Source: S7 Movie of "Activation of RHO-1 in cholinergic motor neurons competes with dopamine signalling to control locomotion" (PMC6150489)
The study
The authors ask how the small GTPase RHO-1, acting in cholinergic neurons, and dopamine signalling relate to each other in controlling how adult C. elegans move. They use mutants, transgenic worms, drug exposure and single-worm tracking, which measures body curvature at five points along the body.

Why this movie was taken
It is the representative recording of nRHO-1* animals exposed to added dopamine. nRHO-1* worms express constitutively active RHO-1 (G14V) from the unc-17 promoter in cholinergic neurons. For tracking, young adults were placed singly on agar plates containing 20 mM dopamine (comparison plates had none), left 20 min, then recorded with Worm Tracker 2.0.4. One panel, one worm, transmitted light; no fluorescent marker is shown. No clock or scale bar is visible, and the frame interval and playback speed are not stated. About half of the 721 frames are repeats. The view may shift because the tracker follows the worm.

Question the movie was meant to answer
How does an nRHO-1* worm move, and how bent is its body, after exposure to dopamine?

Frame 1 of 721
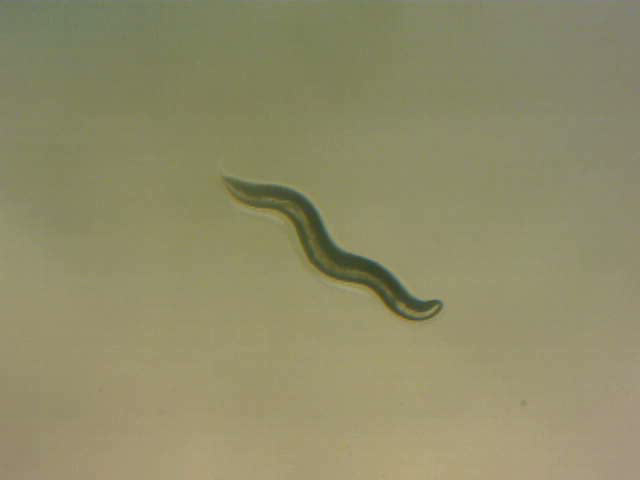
An adult worm crawls by passing bends along its body. Cholinergic motor neurons in the nerve cord excite body-wall muscle on one side, while GABAergic neurons, which they also drive, relax the opposite side. The depth of each bend therefore depends partly on how much acetylcholine is released. Earlier work shows that active RHO-1 in these neurons promotes release, partly by inhibiting the diacylglycerol kinase DGK-1 so that diacylglycerol can recruit UNC-13, and nRHO-1* worms tend to bend deeply. Added dopamine normally does the reverse: it slows or paralyses worms, largely through the D2-like receptor DOP-3 and Gαo in motor neurons. The test is which influence prevails when both act on the same cells.

After about 20 minutes on dopamine, this worm holds a smooth, alternating wave of moderate bends along its trunk, so muscle on opposite sides is contracted in sequence rather than uniformly slack or clenched. The sharpest curve is near the blunt end, probably the head, since the other end tapers to a fine point like a tail. The body is not deeply coiled here, but one posture cannot tell whether dopamine has flattened its bends, nor whether this wave is travelling or frozen in place.

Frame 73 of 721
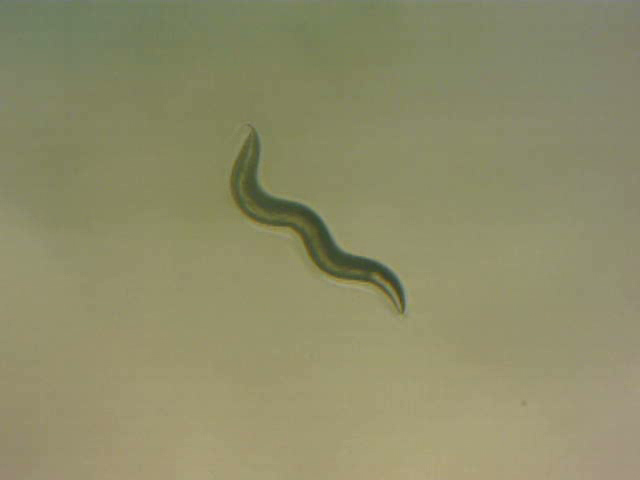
The worm is moving, not paralysed: its bends stay almost fixed on the agar while the body threads through them, with only slight slip. The fine-tipped end leads by about a fifth of a body length and swings into a new, deeper bend, while the opposite end withdraws along the track and its curl reverses. Bending therefore starts at the leading end and passes toward the trailing one, so motor neurons still drive opposing muscles in sequence.

If the fine filament on the leading end is the tail whip, this is a reversal. In other work, A-type cholinergic motor neurons drive backward crawling; they should carry active RHO-1 here, as B-type cells do. The trailing end now also looks pointed, which weakens the earlier bluntness clue, so forward crawling remains possible.

Active RHO-1 may be sustaining acetylcholine release against dopamine's inhibition, but one worm cannot show that.

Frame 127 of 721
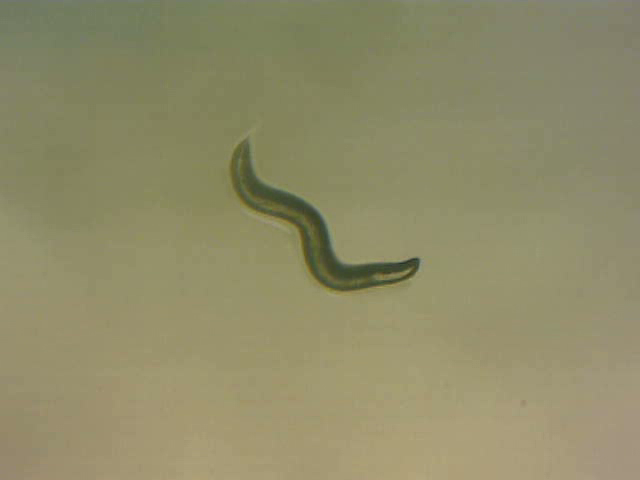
The worm ends its reversal, pauses briefly and starts crawling forward, so its motor circuit can still switch direction on dopamine. The whip-like tail edges further backward at first and then almost stops. It finally withdraws along its track while the opposite end, blunter and with a pale region that is probably the pharynx, pushes ahead. This identifies the head and makes the earlier alternative, that the whip-bearing end was leading a forward crawl, unlikely.

The head straightens during the last of the backward movement, then bends to the other side. As forward crawling begins, the bend behind it deepens, steering the worm onto a new path without a tight coil. From other work, the drive probably shifts from AVA-linked A-type motor neurons to AVB-linked B-type ones, while cholinergic head motor neurons such as SMD and RMD help swing the head. Active RHO-1 may help keep these outputs working, but the pause could be either dopamine's slowing or an ordinary changeover.

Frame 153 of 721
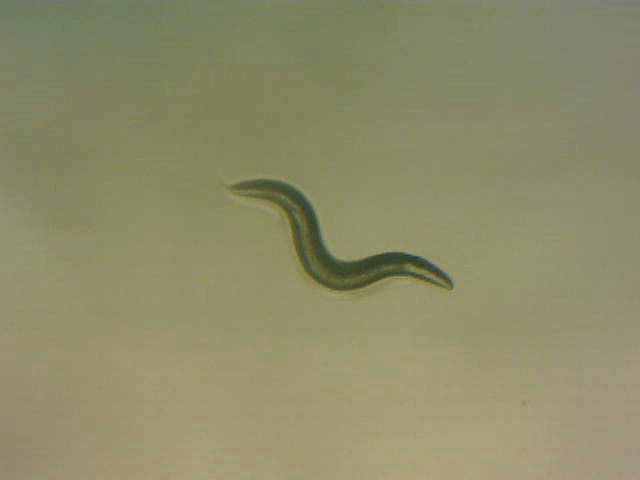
The worm settles into forward crawling: it makes a new bend at the head and passes the older ones back along the body. The head first stays curled to one side, then straightens and curves the other way, completing one side-to-side reversal. Meanwhile, the deep bend behind it stays nearly in place on the agar as the body threads through, so it now lies farther from the head. The tail withdraws along the track, losing its old hook and taking on the curve of the body just ahead.

In other work, B-type cholinergic motor neurons sense the bend in front of them and drive a matching one, which would explain this orderly handover. Both that relay and GABAergic relaxation of the opposite side probably still work here despite dopamine. Active RHO-1 could help by sustaining acetylcholine release. The bends remain distinct but uncoiled; without untreated worms for comparison, dopamine's effect on their depth remains unknown.

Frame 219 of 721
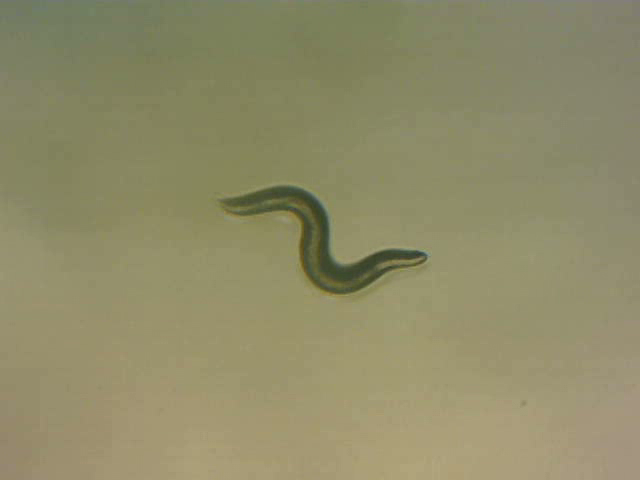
The worm's forward run does not last: after advancing by only a little under another tenth of a body length it backs up again. At first it still creeps forward: the head curls more deeply toward the side it had just begun to turn to, and the tail withdraws slightly. Travel then reverses, and backing soon covers about 0.16 of a body length, more than the advance before it. The head uncurls without yet bending to the other side, partly by swinging sideways and partly by being drawn back, while the whip-bearing tail pushes out past its earlier position and begins to bend the other way. The trunk bends stay nearly fixed on the agar as the body threads backward, and the middle one tightens.

This fits AVA-linked A-type motor neurons taking over from the B-type relay, as inferred for the first reversal. The repeated switching argues against dopamine paralysis. It could reflect raised cholinergic drive from active RHO-1, a dopamine effect on the run, or ordinary exploratory reversals; this recording cannot separate them.

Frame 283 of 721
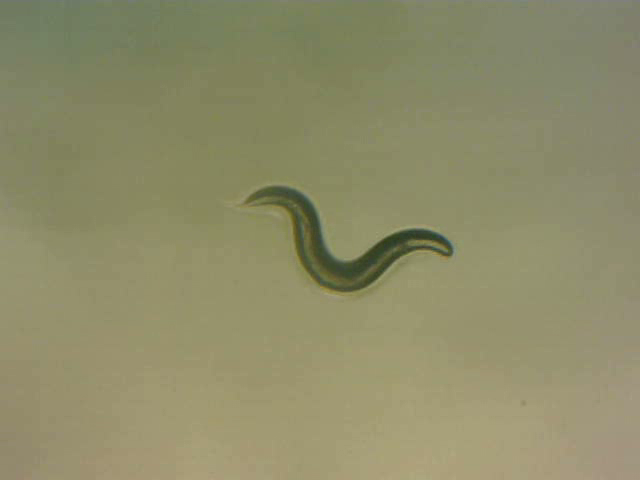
The worm ends this reversal, having backed about a fifth of a body length in all, then crawls forward again. At first the tail pushes further out and bends away, while the head is drawn back nearly straight. As backing fades almost to a stop, the head curls toward the inside of the deep mid-body bend, and only after that does the tail begin to withdraw. Forward thrust follows more quickly: the head extends and swings to the other side, and the tail threads into the track and takes on the hook of the body ahead. The body gains about 0.17 of its length, which nearly undoes the reversal.

The trunk bends stay nearly fixed on the agar throughout, so muscle force becomes travel with little slip in either direction. Head motor neurons probably start the new curl before B-type cells regain control of the trunk. The worm resumes nearly its old heading without an omega turn; in other work, short reversals often end this way. Two recoveries from near-stops show that dopamine has not locked the circuit, although the frequent switching leaves little net progress. Whether active RHO-1 is responsible remains untested here.

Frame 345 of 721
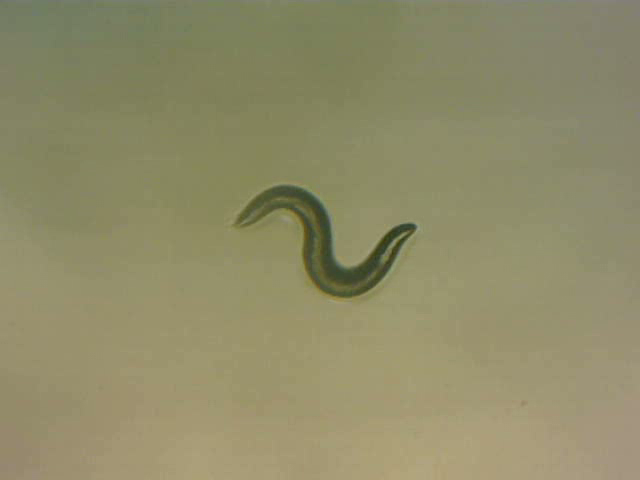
The worm continues forward only briefly, then makes its third reversal, so the last recovery gave another short run rather than sustained travel. At first the head swings to one side and curls into a deep hook while the tail withdraws about a tenth of a body length. Progress nearly stops there. The tail then curls tightly inward and pushes backward along a new path, while the head is drawn out of its hook and ends almost straight. This backing is faster than the stall before it and covers roughly a fifth of a body length.

The middle bend tightens as the body reverses, and the tail builds a broad new bend. Muscle force is therefore strong enough to deepen curves, not just hold them, on dopamine. A-type motor neurons probably drive this from the rear, with active RHO-1 possibly boosting their acetylcholine release. No obstacle is visible, so the reversal may be spontaneous; the repeated switching could come from dopamine, the transgene or normal exploration.

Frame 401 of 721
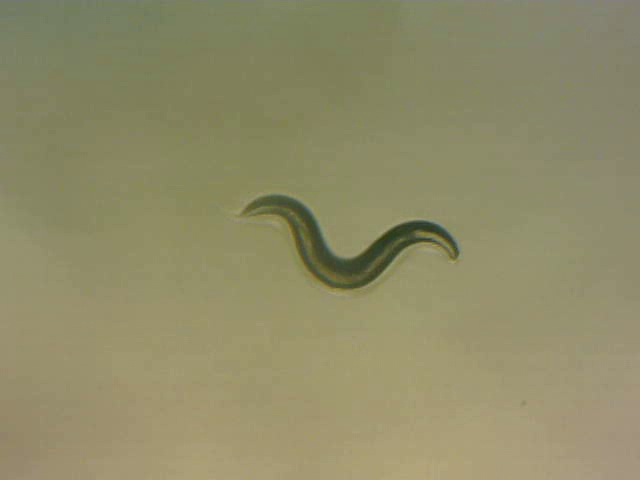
The worm finishes its third reversal and crawls forward again. While the tail backs out about another tenth of a body length and reverses its curve, the head already curls into the mid-body bend and holds that curl through a near-stop. Forward thrust then begins in head and tail together: as the head uncurls, reaches out and bends sharply to the other side, the tail withdraws along its track and regains its hook. This thrust is much quicker than the stall before it and carries the body forward by about 0.17 of its length.

The head repeats the curl that preceded the last restart, so the changeover looks organised. Head motor neurons, probably including SMD and RMD, seem to set this curl while A-type drive fades, before B-type cells pull the whole trunk forward.

The mid-body bend stays near the same spot on the agar but opens as the body threads through, having tightened during backing. Bend depth therefore varies with the phase of movement, so only curvature averaged over time could show what dopamine or active RHO-1 changes.

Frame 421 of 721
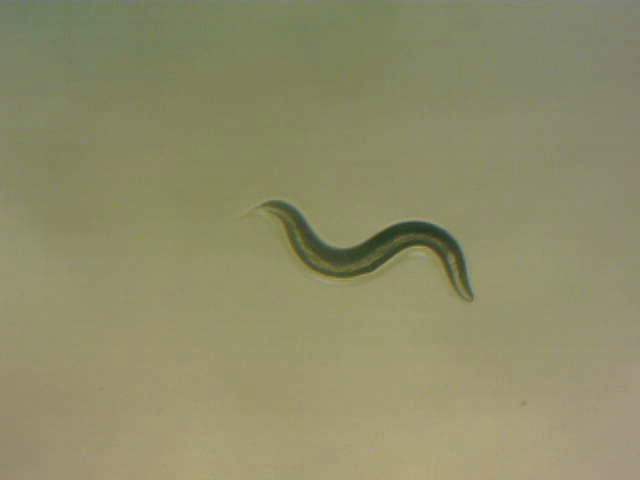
The worm keeps crawling forward, so this restart has now carried through one full turn of the head bend. The head first curls further to the side it had just swung to, then straightens as it advances and its tip begins to turn the other way. The bend it made stays almost fixed on the agar while the neck threads through, so that bend now lies well behind the head. The tail is drawn steadily into the track by under a tenth of a body length, and its hook shortens.

The mid-body bend opens further and shifts slightly toward the tail while the newer front bend stays deep. In other work, curvature usually declines toward the tail during forward crawling, as head motor neurons start each bend and the B-type relay hands it on. Here the shallower bend could also reflect dopamine weakening trunk output more than head output, or recovery from its tightening during backing. Curvature measured separately along the body would help distinguish these.

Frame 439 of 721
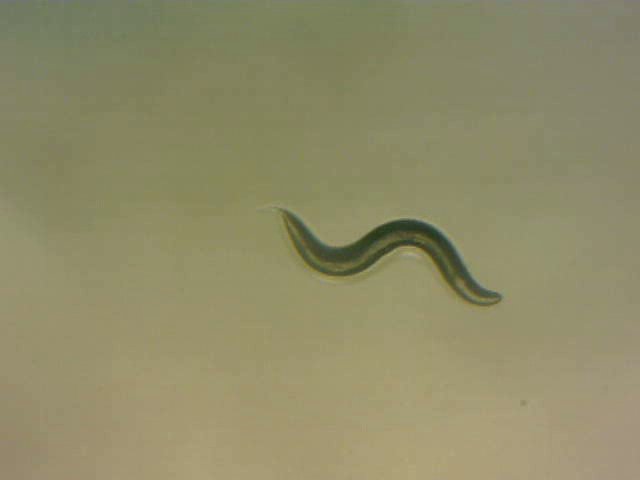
The worm keeps crawling forward and starts the next bend in its wave, so the head oscillation and the relay along the trunk stay coupled on dopamine. The head straightens, then its tip hooks to the opposite side while the neck follows through the earlier bend. The tail is drawn in by about 0.07 of a body length and loses its hook. No stall or reversal interrupts this. Opposing head muscles have probably swapped activity, with SMD and RMD contributing, while B-type cells pass older bends rearward.

The front bend now opens slightly into a broader arch and shifts tailward on the agar, so there is a little slip. Because the head made this bend during forward crawling, recovery from backing is an unlikely cause of its opening. Ordinary decline in curvature away from the head fits, as does weakened trunk drive from dopamine. Active RHO-1 may be sustaining the wave, but the bends are moderate here, not exaggerated.

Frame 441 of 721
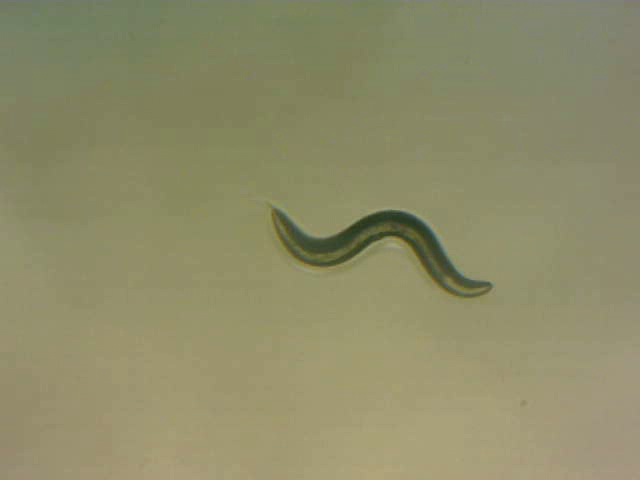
The worm carries on with the same forward stroke: the head tip curls a little further into the bend it has just begun, and the front arch lies slightly closer to the bend behind it. The tail is drawn in only slightly, so the wave advances by a small step with no stall or reversal. Head motor neurons are probably still strengthening contraction on the inside of the new curve while B-type cells hand the older bends rearward.

The whole body also jumps sideways and toward its tail at once, which crawling along a track would not produce, so this is probably the tracker moving the view. The slip I inferred in the last note is therefore uncertain, because it assumed a still view. The body's shape still supports a travelling wave of moderate depth on dopamine, but this brief interval adds nothing about whether active RHO-1 is what sustains it.

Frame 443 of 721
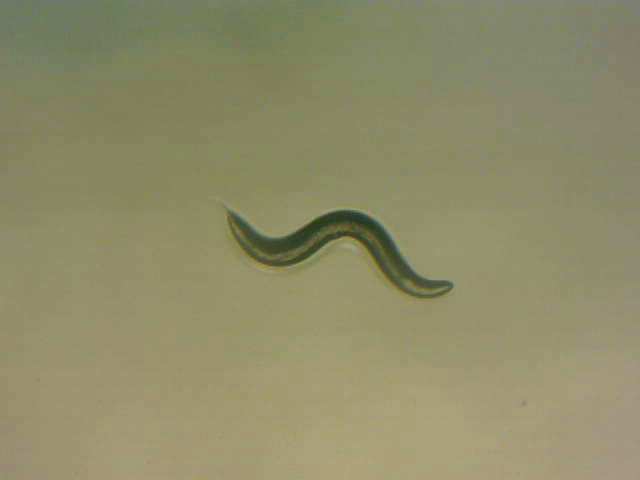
The worm is still in the same forward stroke, with almost no change in posture. The head tip stays curled into its new bend and reaches very slightly further from the front arch, while the tail keeps the gentle curve it took on after losing its hook. Head motor neurons and the B-type relay are therefore probably holding the same pattern of muscle contraction, with the wave advancing too little here to measure reliably.

The whole worm again shifts tailward, by more than a tenth of its length, but this is not a fourth reversal. In the earlier reversals the body threaded back through its bends and the tail built a new curve, whereas here head, arches and tail move together, as expected if the tracker moved the view. The interval shows moderate bends persisting on dopamine, but says nothing new about speed or about active RHO-1's part in sustaining them.

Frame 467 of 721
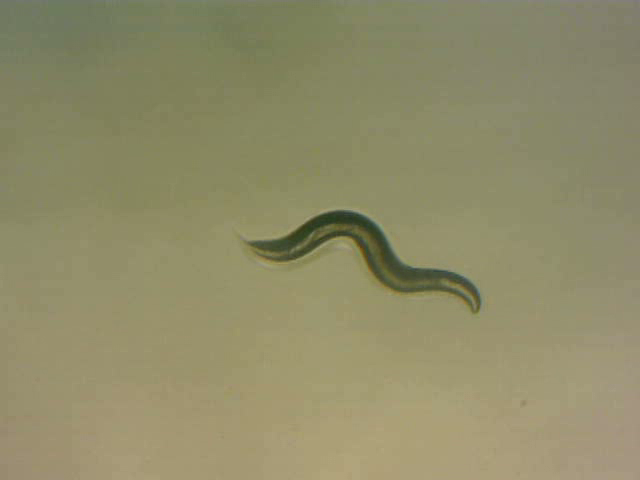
The worm completes another half-cycle of its forward wave, so this run has now carried the head to one side and back again without a reversal. The head extends out of its previous curl, straightens, then hooks progressively to the opposite side. The bend it leaves becomes a neck bend, and the tail threads into the track by roughly an eighth of a body length. Opposing head muscles have evidently exchanged contraction, probably through SMD and RMD, while B-type motor neurons relay the older bends rearward.

Forward progress is fastest while the head extends and slows as the hook deepens. Earlier slowdowns with a hooked head preceded reversals, but the tail is still withdrawing here. The arches slide slightly tailward with no sudden view jump, again suggesting modest slip.

The new head bend is deep while the trunk bends stay moderate. Dopamine has therefore not abolished strong head bending, though active RHO-1's contribution remains untested.

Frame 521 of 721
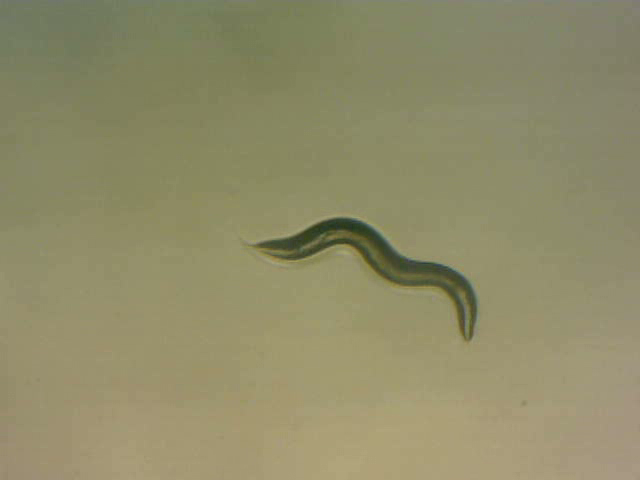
The worm keeps crawling forward but much more slowly. It spends this interval, about twice as long as the last half-cycle, extending one head bend without swinging back. The head first pushes along the curve it had hooked into, almost stalls with its tip turned slightly further inward, then creeps ahead and begins to straighten. The hook becomes a longer, deep neck bend, so head motor neurons have probably kept driving the same side while B-type cells pass that bend rearward.

The head gains about a tenth of a body length, but the tail withdraws by only a few hundredths, all of it early. The difference fits the trunk bends flattening, which lengthens the body's reach: the bend behind the neck loses about a quarter of its curvature and the next one about an eighth. This is a change in body shape, so it would not depend on whether the view is still. Weaker trunk output under dopamine could explain both the slowing and the flattening, but an ordinary pause could too. Active RHO-1 may be helping to sustain the neck bend.

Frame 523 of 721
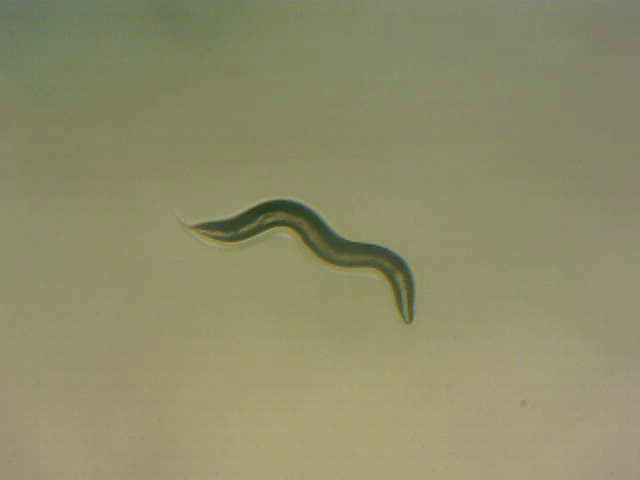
The worm barely changes posture, so its motor neurons are probably still holding the same slow forward stroke: a deep neck bend with flatter trunk bends behind it. The head tip straightens very slightly, continuing its earlier trend, but this change is close to the limit of what can be measured. The tail keeps its gentle curve and builds no new bend.

The whole body shifts tailward and sideways by nearly a quarter of its length, with head, arches and tail moving together. Backward crawling would have threaded the body through its bends, so this is almost certainly the tracker recentring the view, not a fourth reversal. The flattening of the trunk still stands, because it is a change in body shape. Whether dopamine or an ordinary pause caused it remains open.

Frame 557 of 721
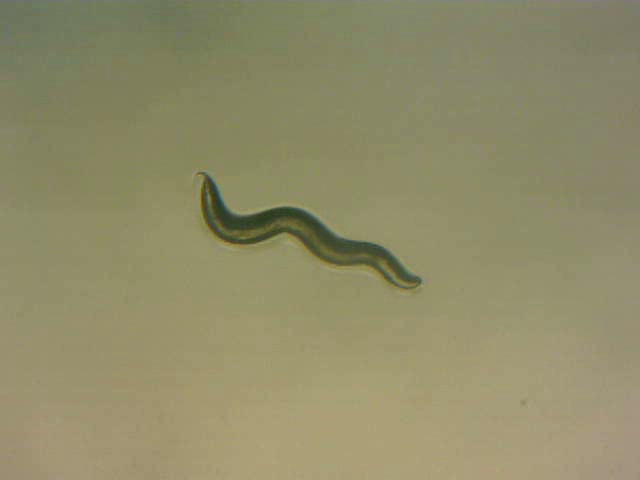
The worm backs up for the fourth time, so the slow phase was a prelude to reversal after all. The head first straightens with little travel. The tail then swings out and pushes past its earlier position into a new, almost right-angled bend. The middle arches stay nearly fixed while the body threads backward by about a tenth of its length and the neck bend opens. Finally, the head tip hooks to the opposite side.

The deepest curve now lies near the tail, as expected if A-type motor neurons start the wave from the rear. The flattened trunk bends seen earlier therefore do not reflect a lasting inability of posterior muscle to bend on dopamine, although weaker B-type drive during forward crawling remains possible. Active RHO-1 may support this strong posterior output, but a non-transgenic worm might bend similarly.

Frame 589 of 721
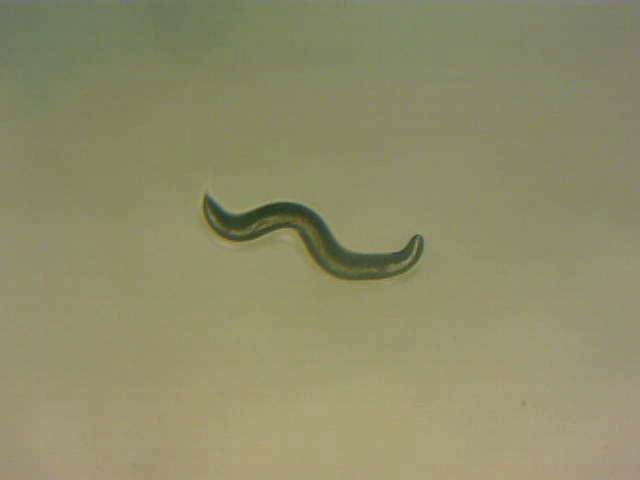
The worm ends its fourth reversal and starts forward again, using the same head-first restart as before. The tail backs out only a few hundredths of a body length more while the head keeps curling toward the side it had just hooked to. Posture then nearly freezes, and a quicker phase follows: the curl deepens and the tail withdraws along its track by a little under a tenth of a body length. The head mostly swings sideways, so forward thrust has barely carried it onward yet.

The small opposing bend in the neck flattens away, joining the head curl and the trunk bend behind it into one broad, deeper arch. Head motor neurons have probably recruited neck muscle on the same side while B-type cells replace fading A-type drive.

This trunk bend deepens as forward movement resumes, which weakens the idea that dopamine persistently limits B-type output. Active RHO-1 might support that recovery, but ordinary phase-dependent bending would look the same.

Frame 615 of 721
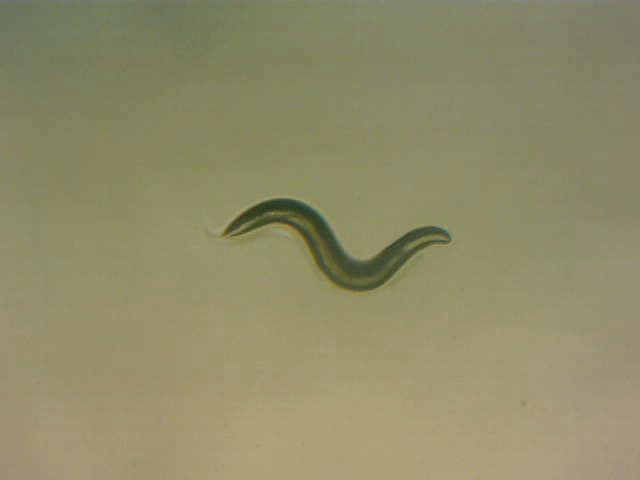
The worm turns its restart into real forward crawling, and the head starts the next half-cycle of the wave. At first the head uncurls with little advance while the tail already slides back along its track. A quicker thrust then carries the head out nearly straight, and its tip finally turns to the opposite side. The tail withdraws by over a tenth of a body length, losing the sharp bend built during the fourth reversal and taking on the curve of the trunk ahead of it. This resembles the earlier restarts, with head motor neurons probably setting the new bend as B-type cells regain the trunk.

The broad arch behind the head tightens into a deeper, narrower bend while the worm moves forward. This adds to the evidence that dopamine does not persistently prevent strong bending under forward drive, at least in this anterior trunk region. Active RHO-1 may help sustain that force, but so could normal acetylcholine release.

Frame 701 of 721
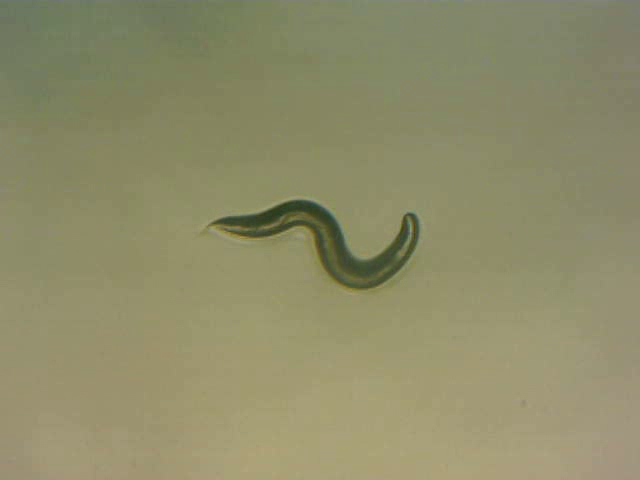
The worm makes only a short forward advance before backing up for the fifth time, so the "real forward crawling" of the last note was another brief run. The head first pushes out a little and hooks further toward the side it had begun to turn to, then nearly stalls. The tail next backs out by about a tenth of a body length, losing its curve and starting to bend the other way, while the head unhooks and is drawn back. Backing is quickest as the head straightens, then slows as the head curls into the bend behind it. That curl accompanied earlier restarts, but no forward movement has followed yet.

A-type motor neurons probably took over from B-type cells, and head motor neurons may now be setting up another switch. Both trunk bends tighten during backing, so strong contraction persists on dopamine. The repeated short runs suggest unstable direction control rather than paralysis, though whether dopamine, active RHO-1 or ordinary exploration causes it remains unresolved.

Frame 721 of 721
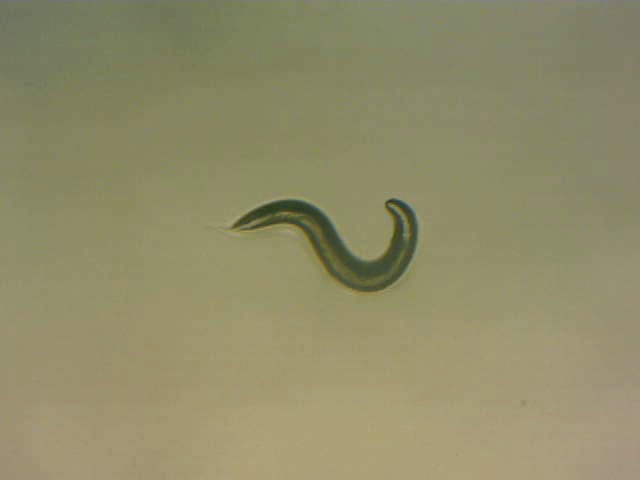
The worm ends its fifth reversal and starts forward again, so the head curl in the last note did precede a restart. Posture barely changes at first. The head then curls further along the inside of the bend behind it, and the tail withdraws by nearly a tenth of a body length, mostly near the end. Head and tail advance by similar amounts, so the trunk is being threaded forward rather than the head merely swinging.

The head and anterior trunk join into one deep, open hook, while the bend nearer the tail broadens and the tail loses its opposing curve. Head motor neurons probably set this bend as A-type drive fades and B-type cells regain the trunk.

Across the movie, this worm remains able to bend strongly and reverse repeatedly on dopamine, with pauses and short runs but no lasting paralysis. Active RHO-1 sustaining acetylcholine release could explain that, but untreated and non-transgenic worms, and curvature averaged over time, are needed to test it.

